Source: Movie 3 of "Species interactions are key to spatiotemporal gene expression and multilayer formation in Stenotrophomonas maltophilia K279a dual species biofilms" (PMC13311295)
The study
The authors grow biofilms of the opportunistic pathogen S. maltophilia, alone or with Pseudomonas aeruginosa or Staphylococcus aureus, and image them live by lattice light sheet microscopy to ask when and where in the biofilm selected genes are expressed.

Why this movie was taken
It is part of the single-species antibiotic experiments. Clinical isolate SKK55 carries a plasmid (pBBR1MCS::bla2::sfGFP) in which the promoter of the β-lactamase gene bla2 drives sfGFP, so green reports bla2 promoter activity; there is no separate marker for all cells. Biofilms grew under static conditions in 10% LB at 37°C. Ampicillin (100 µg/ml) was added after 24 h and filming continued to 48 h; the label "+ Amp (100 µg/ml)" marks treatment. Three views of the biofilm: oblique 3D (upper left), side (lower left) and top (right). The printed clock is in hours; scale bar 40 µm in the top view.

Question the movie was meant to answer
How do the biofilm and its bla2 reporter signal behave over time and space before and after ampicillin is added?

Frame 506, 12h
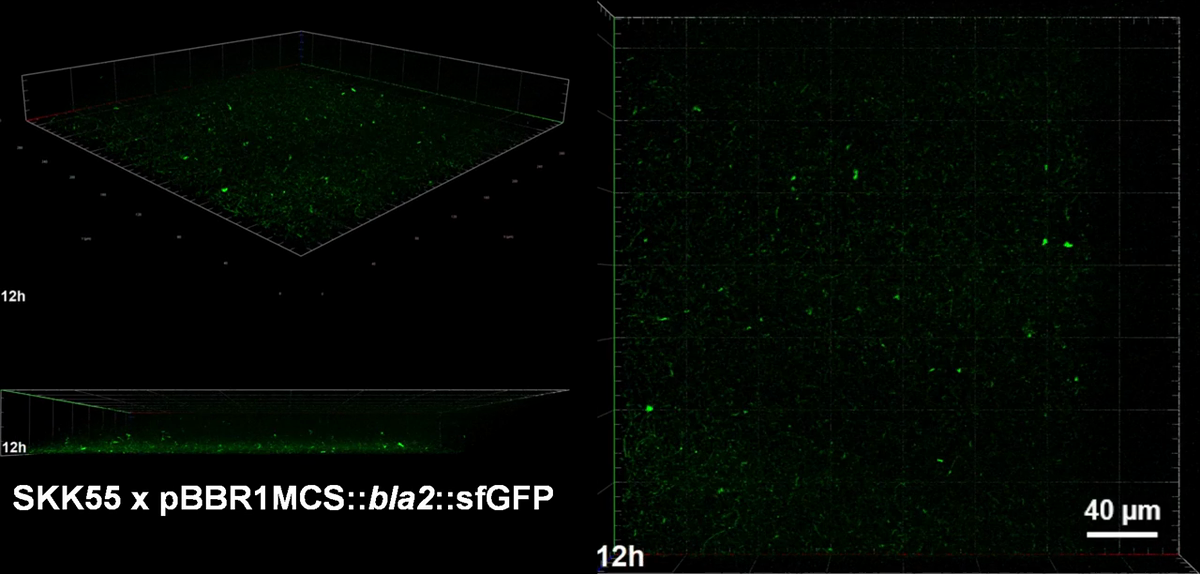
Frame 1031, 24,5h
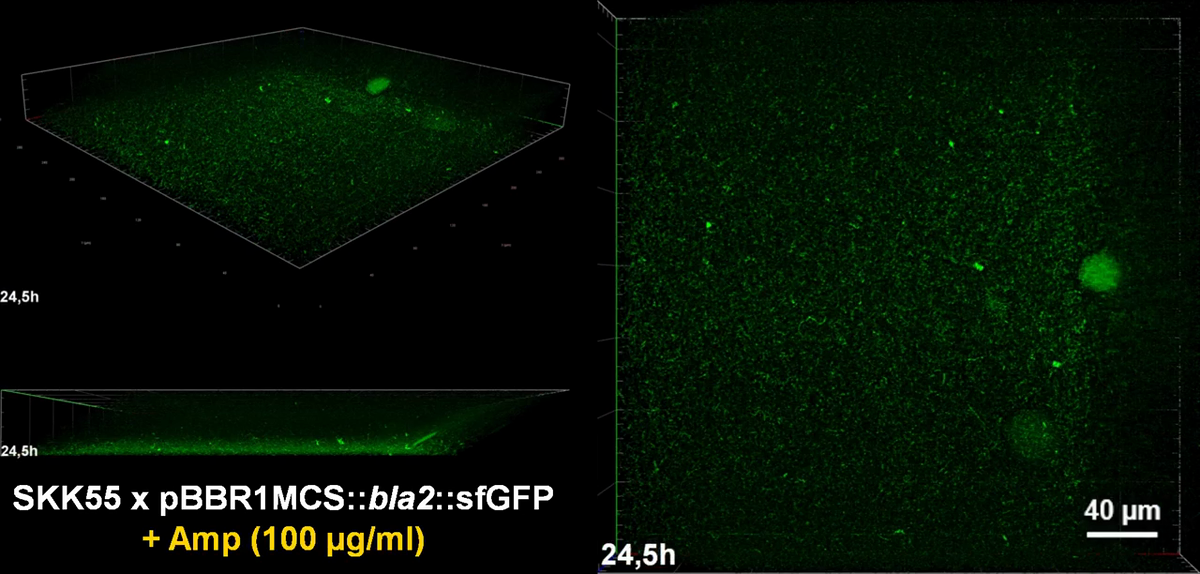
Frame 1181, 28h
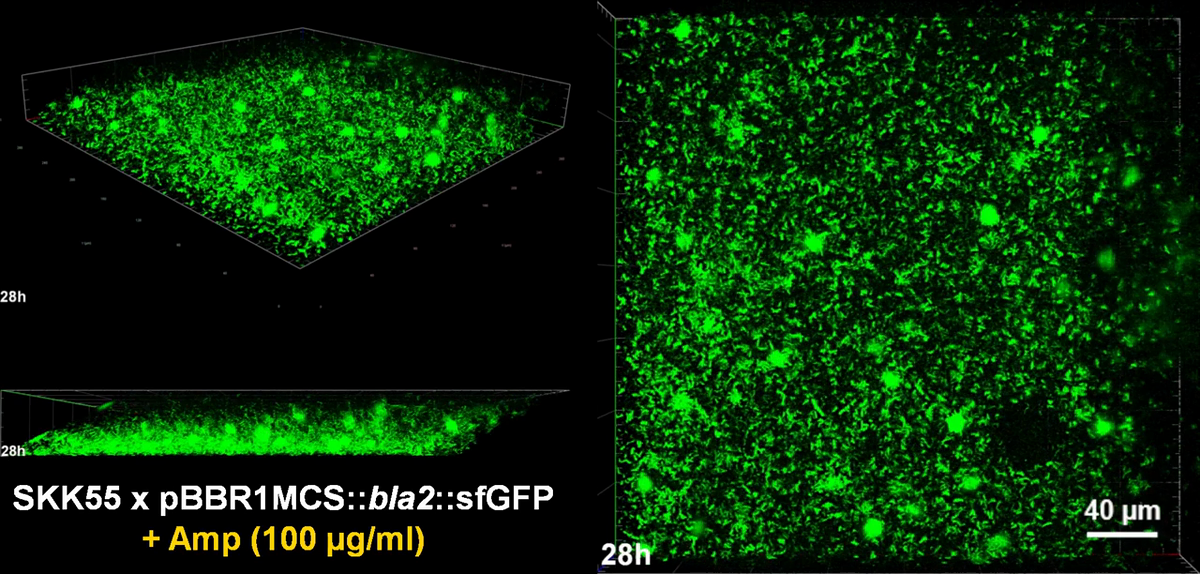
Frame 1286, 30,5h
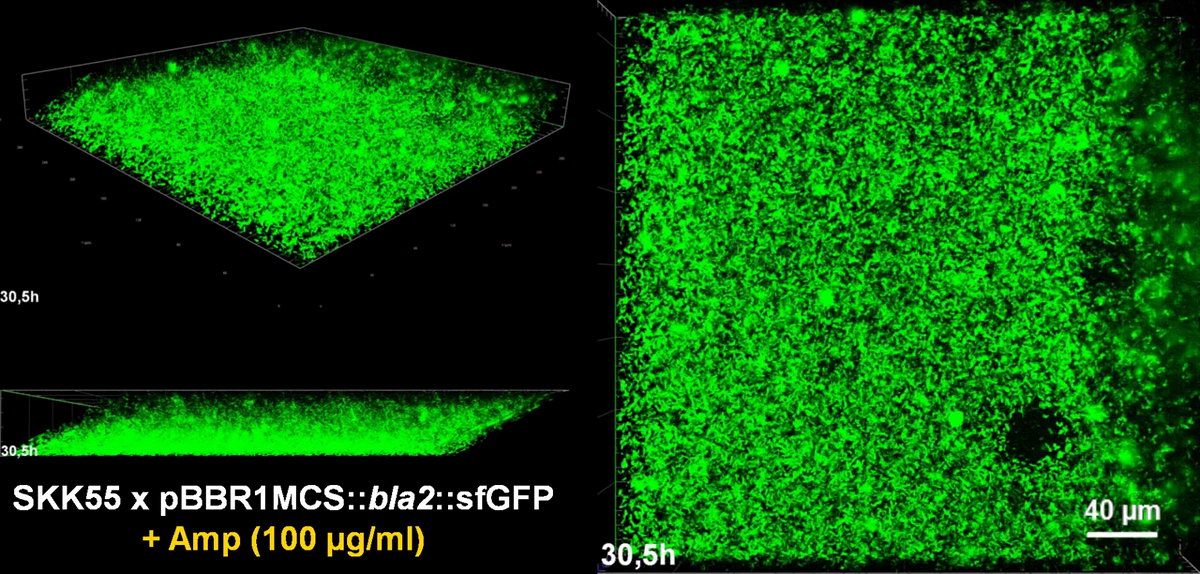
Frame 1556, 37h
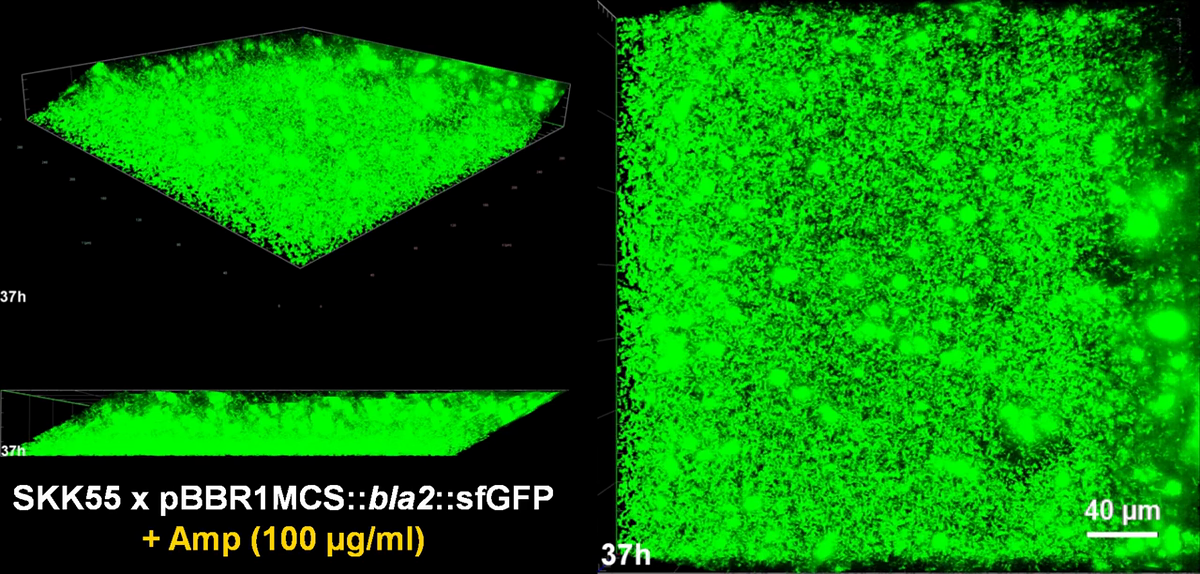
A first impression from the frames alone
Bla2 reporter stays flat for about 2 h after ampicillin, then appears abruptly from local foci rather than as a uniform rise. Seen: the lawn is still dim at 26 h. By 27 h very bright rods are scattered through the field, densest around one patch, after first clusters at 26.5 h. In other work, AmpR-linked induction follows disturbed wall recycling and can begin soon after a beta-lactam arrives. A 2 h lag in an established biofilm, ending in a switch-like onset, is therefore unexpected. The paper's companion movie, with drug from 0 h, shows a raised signal by 2 h. Inference: dormant cells may need to resume wall synthesis before ampicillin produces an inducing signal, the response may be thresholded, or induced cells may arrive from elsewhere.

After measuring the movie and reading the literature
Late, all-or-none resistance reporter onset in a biofilm
In one recording of a day-old bacterial biofilm, a resistance-gene reporter stayed flat for about two hours after ampicillin; then fully bright cells and clumps appeared, both above and within the dim bottom layer, while the dim layer between them did not brighten.

First, the limits. There is one recording with ampicillin added at 24 h, no marker for all cells, no mock addition in the movies, and one volume per half hour. The origin of the bright cells and the cause of the delay cannot be tested here.

The reader's observation stands. On the printed clock the bla2 reporter is flat from 24.5 to 26 h, then departs abruptly: 24 bright objects at 26 h, 140 at 26.5 h, 639 at 27 h, 1009 at 27.5 h. Clusters mark 26.5 h only; by 27 h bright rods are spread through the field. The paper's text calls the response rapid and confined to upper layers, but its Fig. 4A plots the rise at about 26.5-27 h, with a first bright band at about 5-32 µm. So the delay is in print, unremarked.

The movie adds that the onset is all-or-none. While bright cells multiply, the lawn between them does not brighten; it falls from 20.3 to about 17. That argues against a smooth rise stretched by display scaling. The increase is too fast for division alone.

Two origins remain nearly equal. Loose or upper-layer cells covering an unresponsive lawn would explain why 18 of 56 bright objects lie above the lawn at 26.5 h (0 of 31 at 26 h), why 71 of 81 are not found in place half an hour later, and why 2 of 2 sites under round bodies stay dark for hours. Against it, 38 of 56 lie at lawn height, and larger clusters persist more than chance allows (3 of 13 versus 0.3 expected; 13 of 63 versus 4.2), as in-place switching would give. The lawn in the central hole also dims, so the body may have altered or hidden that spot, and sparse spots without a body occur.

The length of the delay is uncertain. Lawn pattern and level break at 24 h, and Methods give no dosing details. With drug at 0 h, excess signal appears by 1-1.5 h. Movie 2's untreated panel is the same recording as Movie 3 before drug, matched at 5 of 5 times, including the 24 h frame labelled '+ Amp'. The useful control, Fig. 4A1, stays low to 48 h. Fig. S1 could not be opened.

ON/OFF expression of this promoter in planktonic cells is known (PMC4667094). What is left is a biofilm case: delayed, all-or-none, with no early rise in the lawn between bright cells. Dormancy release is untested.

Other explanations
1. In-place threshold switching of invisible or dim cells (about 40%). For: known ON/OFF expression of this promoter (PMC4667094); 38 of 56 objects at lawn height; persistence of larger clusters above chance; lengths like lawn cells (medians 3.1-3.4 µm). Against: bright cells at 26.5 h do not sit on pre-bright lawn of 26 h (23.5 versus 22.3 ± 1.6, a weak test); dark body sites.
2. Dormant cells must resume wall synthesis before the signal forms (about 20% as cause of the delay; compatible with either origin). For: excess by 1-1.5 h with drug at 0 h. Untested.
3. Delay partly a timing artefact (about 25% contribution): pre- and post-drug data are separate deposits, Methods do not give dosing details, and the 24 h frame labelled '+ Amp' is also Movie 2's untreated 24 h frame.
4. Medium disturbance or resuspension alone (about 10%): no mock addition is described. Fig. 4A1 has stripes near 21.5 and 24 h, no lasting rise.
5. Age-driven switch independent of drug (about 5%): seen in planktonic K279a at 27-32 h. Against: Fig. 4A1 stays low to 48 h.
6. Display scaling (<5%): the background falls as bright cells appear; BiofilmQ shows the same jump.
7. Clonal growth alone (<5%).

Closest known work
Nearest opened: PMC4667094, S. maltophilia K279a bla_L2 promoter reporter. Same: ON and OFF cells side by side; late switch from <5% ON at 27 h to >90% at 32 h in shaken culture, irrespective of ampicillin. Differs: planktonic, no biofilm, no timing from drug addition, no height.
Source PMC13311295 (opened): Fig. 4A plots the late abrupt rise.
Left as new: within a biofilm, the onset is all-or-none with no rise between bright cells, part of it above the lawn, and 2 of 2 body sites left dark.
Not opened: P. aeruginosa microcolony-periphery induction (source's ref. 41, known only; the PMC id I guessed was not in the collection); PMC3660660 (abstract); PMC13228419 (abstract), E. faecalis coupled planktonic and biofilm populations under beta-lactam, no induction reporter.
Other searches found no delayed, lawn-sparing induction; absence from this open collection is weak evidence.

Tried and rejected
- Display scaling as cause of the jump: rejected.
- Sustained spread from one focus: not supported after 26.5 h, though larger clusters persist above chance.
- Bright cells longer than lawn cells: no difference until 27 h.
- Bright cells pre-marked in the 26 h lawn: no relation, but the lawn correlates only about 0.2 between frames, so weak.
- Hole as proof of settling: rejected as proof; the lawn inside it dims and sparse spots without a body exist.
- First body detector picked up single rods, edges and the scale bar; replaced by one that keeps only diffuse objects seen at both 24.5 and 25 h.
- First image match of Movie 2 to Movie 3 inconclusive; decisive at the right scale.

